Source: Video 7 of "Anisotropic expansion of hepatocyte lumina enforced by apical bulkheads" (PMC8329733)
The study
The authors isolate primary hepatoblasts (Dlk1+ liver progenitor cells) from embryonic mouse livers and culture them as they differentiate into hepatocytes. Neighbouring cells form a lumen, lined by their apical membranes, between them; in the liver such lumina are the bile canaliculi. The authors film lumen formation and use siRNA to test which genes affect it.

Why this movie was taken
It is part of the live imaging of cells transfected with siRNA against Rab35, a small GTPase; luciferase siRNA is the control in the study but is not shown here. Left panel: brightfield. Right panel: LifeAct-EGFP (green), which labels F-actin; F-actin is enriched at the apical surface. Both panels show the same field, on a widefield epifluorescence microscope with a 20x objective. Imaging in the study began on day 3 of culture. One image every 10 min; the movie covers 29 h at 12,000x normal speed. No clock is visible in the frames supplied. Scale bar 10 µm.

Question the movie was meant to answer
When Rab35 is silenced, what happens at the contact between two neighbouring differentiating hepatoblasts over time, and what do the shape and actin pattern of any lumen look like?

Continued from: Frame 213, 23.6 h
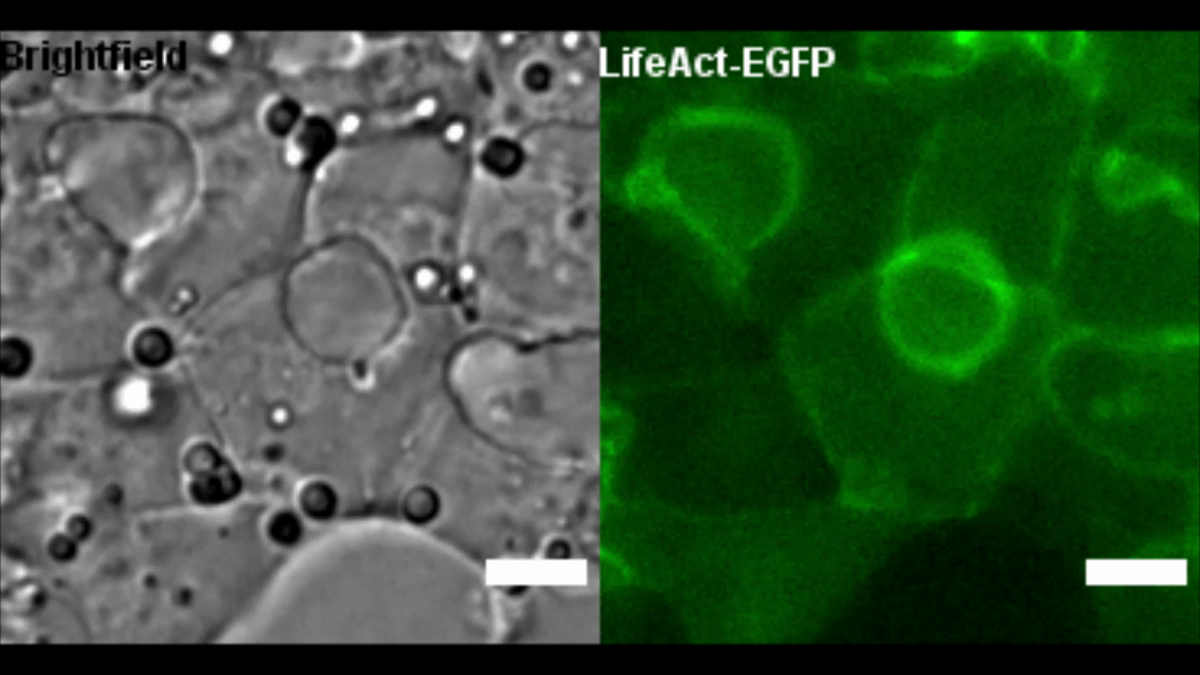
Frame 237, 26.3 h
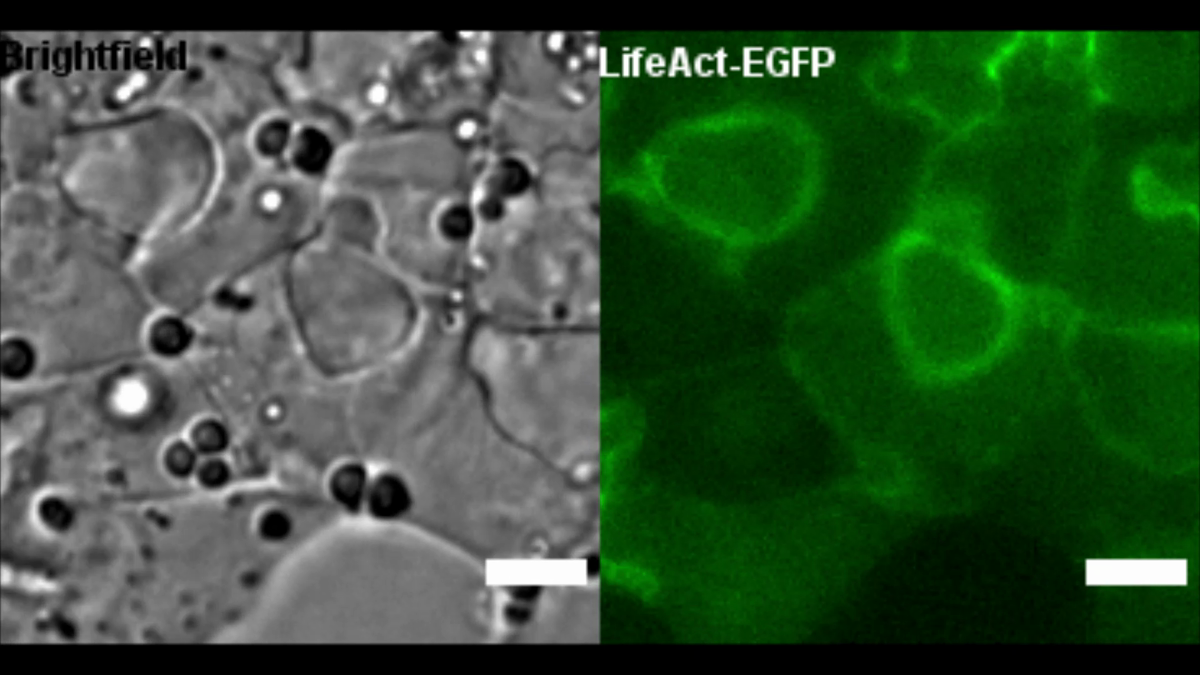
The oval cell and the large cell are deforming their lumen for the first time in hours, mainly where it projects into the oval cell. The broad actin cap beyond the crossing line narrows from one side by 25.0 h and becomes a bump by 25.4 h. By 26.3 h it is a knob about 5 µm wide with weak, diffuse LifeAct, while the main cavity, nearly 13 µm across, turns angular with a flatter face along the cells' contact. The oval cell's cortex has probably contracted around most of the cap, leaving pressure to bulge a softer patch, much like a bleb; in cultured hepatocytes, raising canalicular pressure by injection ends in apical blebbing (PMC9930133). A vacuole beside the lumen could look similar. The knob resembles a side pocket more than canalicular elongation.

Brightfield now shows a boundary at the knob's base, so my undivided-cavity reading is weaker: the crossing line may mark a fold, neck or partial septum.

The upper-left space shortens its tail into a smooth oval. The reopened space to the right stays refractile but its convex end becomes angular again, so its pressure or the pull of its junctions is still changing.

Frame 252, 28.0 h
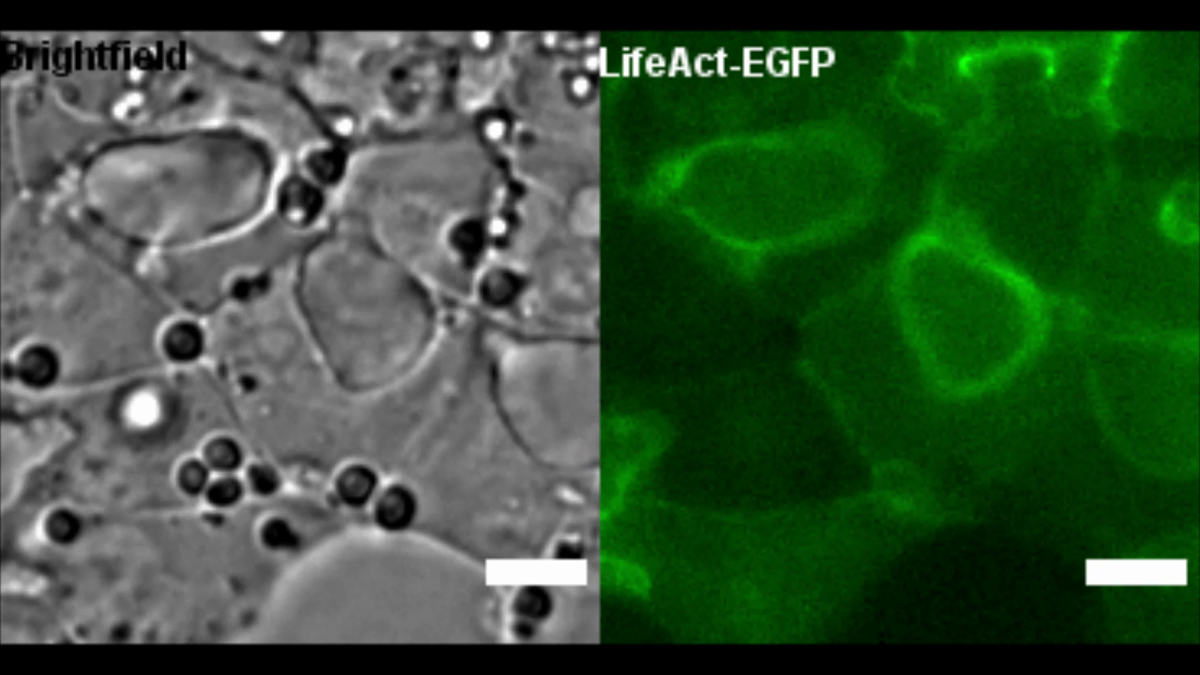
The oval cell and the large cell are pulling the side knob back in while their main lumen enlarges. The knob narrows from about 5 to 3-4 µm, mostly by 27.2 h, and by 28.0 h is a low cap with a faint base. Over the same period the cavity grows from roughly 13 to 14 µm, stretching most along the axis through the knob, and the actin ring expands with it. Recovery of the cortex around a bleb, returning fluid to the main space, would explain both, although the small volume lost suggests that new filling also contributes. A shrinking vacuole remains possible.

The lumen stays blunt, with straight faces beside the cell contacts and a rounded base, so neighbouring cells and junctions probably constrain it. It shows no canalicular branch.

The upper-left structure stretches from about 15 to 19 µm as it flattens, and its actin dims at the far end while staying dense at the opposite tip. Its smooth oval outline keeps a lumen plausible, though an overlapping cell is not excluded.

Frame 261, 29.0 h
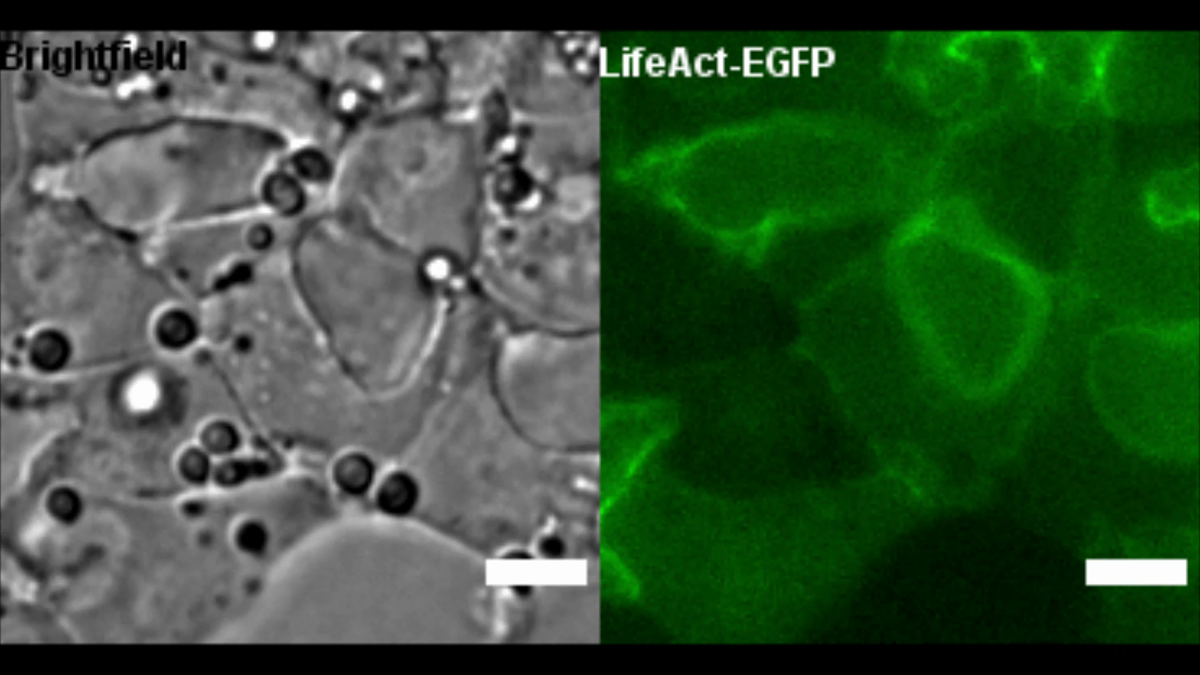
The oval cell and the large cell reabsorb the last of the side knob, and their lumen lengthens into its place. The knob's base fades by about 28.3 h. By 29.0 h the brightfield cavity is a blunt teardrop about 17 µm long, up from roughly 15, and still about 13 µm wide. Its LifeAct rim stays continuous but dims and softens, perhaps as the cortex spreads over more wall, or from focus or bleaching. Reopening of the neck, plus some filling, would explain this better than canalicular growth: the lumen remains a single broad cavity with no branch. Over 29 h, then, these Rab35-siRNA cells opened a lumen that rounded up and widened; only the control could show whether Rab35 loss caused that shape.

The oval cell's nucleus, with a dark nucleolus-like spot, comes clearly into view in the part of the cell away from the lumen. A vesicle reaches the lumen's corner without visible fusion.

The upper-left space sharpens into a spindle whose tips meet cell borders. It still shows no nucleus, so it probably remains a lumen, now stretched between its junctions.

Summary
Neighbouring hepatocyte progenitors build a lumen by concentrating F-actin where apical membranes will probably face each other, then opening a space there. In such cells, fluid transport generally supplies pressure, which cortical actomyosin and junctions resist. Here the oval and large cells gathered LifeAct-labelled actin at one end of their contact, forming a compact focus by 4.2 h. They extended and withdrew this site until about 7.7 h, then kept a growing wedge whose centre became lastingly dimmer than its rim from about 9.2 h, the probable opening. The pocket was D-shaped at 10.4 h and almost circular by 13.1 h. Brightfield supported a cavity faintly from about 12.4 h and clearly from about 14.7 h. From then on the lumen grew almost steadily: the distance between its actin walls rose by about 0.45 µm per hour on average, from 5.3 µm at 9.6 h to 7.7 at 13.7 h, 10.4 at 19.3 h and 12.1 at 23.6 h, so fluid entry kept exceeding leakage. A side knob appeared by 25.4-26.3 h and was reabsorbed, leaving a blunt teardrop about 17 by 13 µm at 29.0 h.

Other actin-walled, refractile spaces without a visible nucleus are probably lumina too. One to the right collapsed into folds at about 10.7-13 h and was open again by 22-23 h; the upper-left one kept changing between rounded and angular forms.

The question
Partly. After Rab35 siRNA, these two cells still assembled an actin-rich site at their contact and opened one lumen. It was a single broad cavity, round within about 10% from 12.4 to 24 h, with a nearly continuous LifeAct rim; it became a moderately elongated teardrop only at the end, without canalicular branches. The frames at 9.6, 13.7, 19.3 and 29.0 h show this sequence. In the study's Video 1, of cells not described as silenced, a lumen instead becomes three to four times longer than wide within 23 h and shows transverse actin stripes, which are not seen here. Later work with the same cells reports that Rab35 silencing removes apical bulkheads and gives isotropic lumen growth and multicellular cysts (PMC11607689), so this lumen fits a loss of directional growth. The movie alone cannot assign that to Rab35: it follows one lumen in detail, with no luciferase control and no measure of knockdown. Apical identity is also inferred from actin alone.

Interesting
1. An actin line crossed the lumen's upper part from about 17.7-19.3 h and later bowed toward the oval cell. It could be the cells' junction above or below the cavity, or a fold or partial septum. Apical bulkheads, folds that connect facing hepatocytes across the lumen and hold against pressure (PMC9930133), would be expected to run from one cell to the other, whereas this line runs between the two junctional corners. Junction is therefore my preference; confocal stacks with ZO-1 and an apical marker would decide.

2. At 15.9-16.4 h a vacuole in the oval cell lost its actin coat, appeared about 7 µm away against the lumen and shrank, while actin thickened on that wall and the lumen widened from 8.7 to 9.2 µm after nearly an hour without growth. Fusion would supply membrane and fluid, but no opening was seen and the body may have left focus; confidence is low to moderate. A membrane label, luminal dye and faster confocal stacks would test it.

3. The partners' walls behaved unequally: the pocket first bulged toward the large cell, and later a knob entered the oval cell and retracted. Local cortical weakening under pressure could cause this, though a vacuole could mimic the knob; confidence is low to moderate. Myosin imaging, luminal dye and local laser ablation would test it.

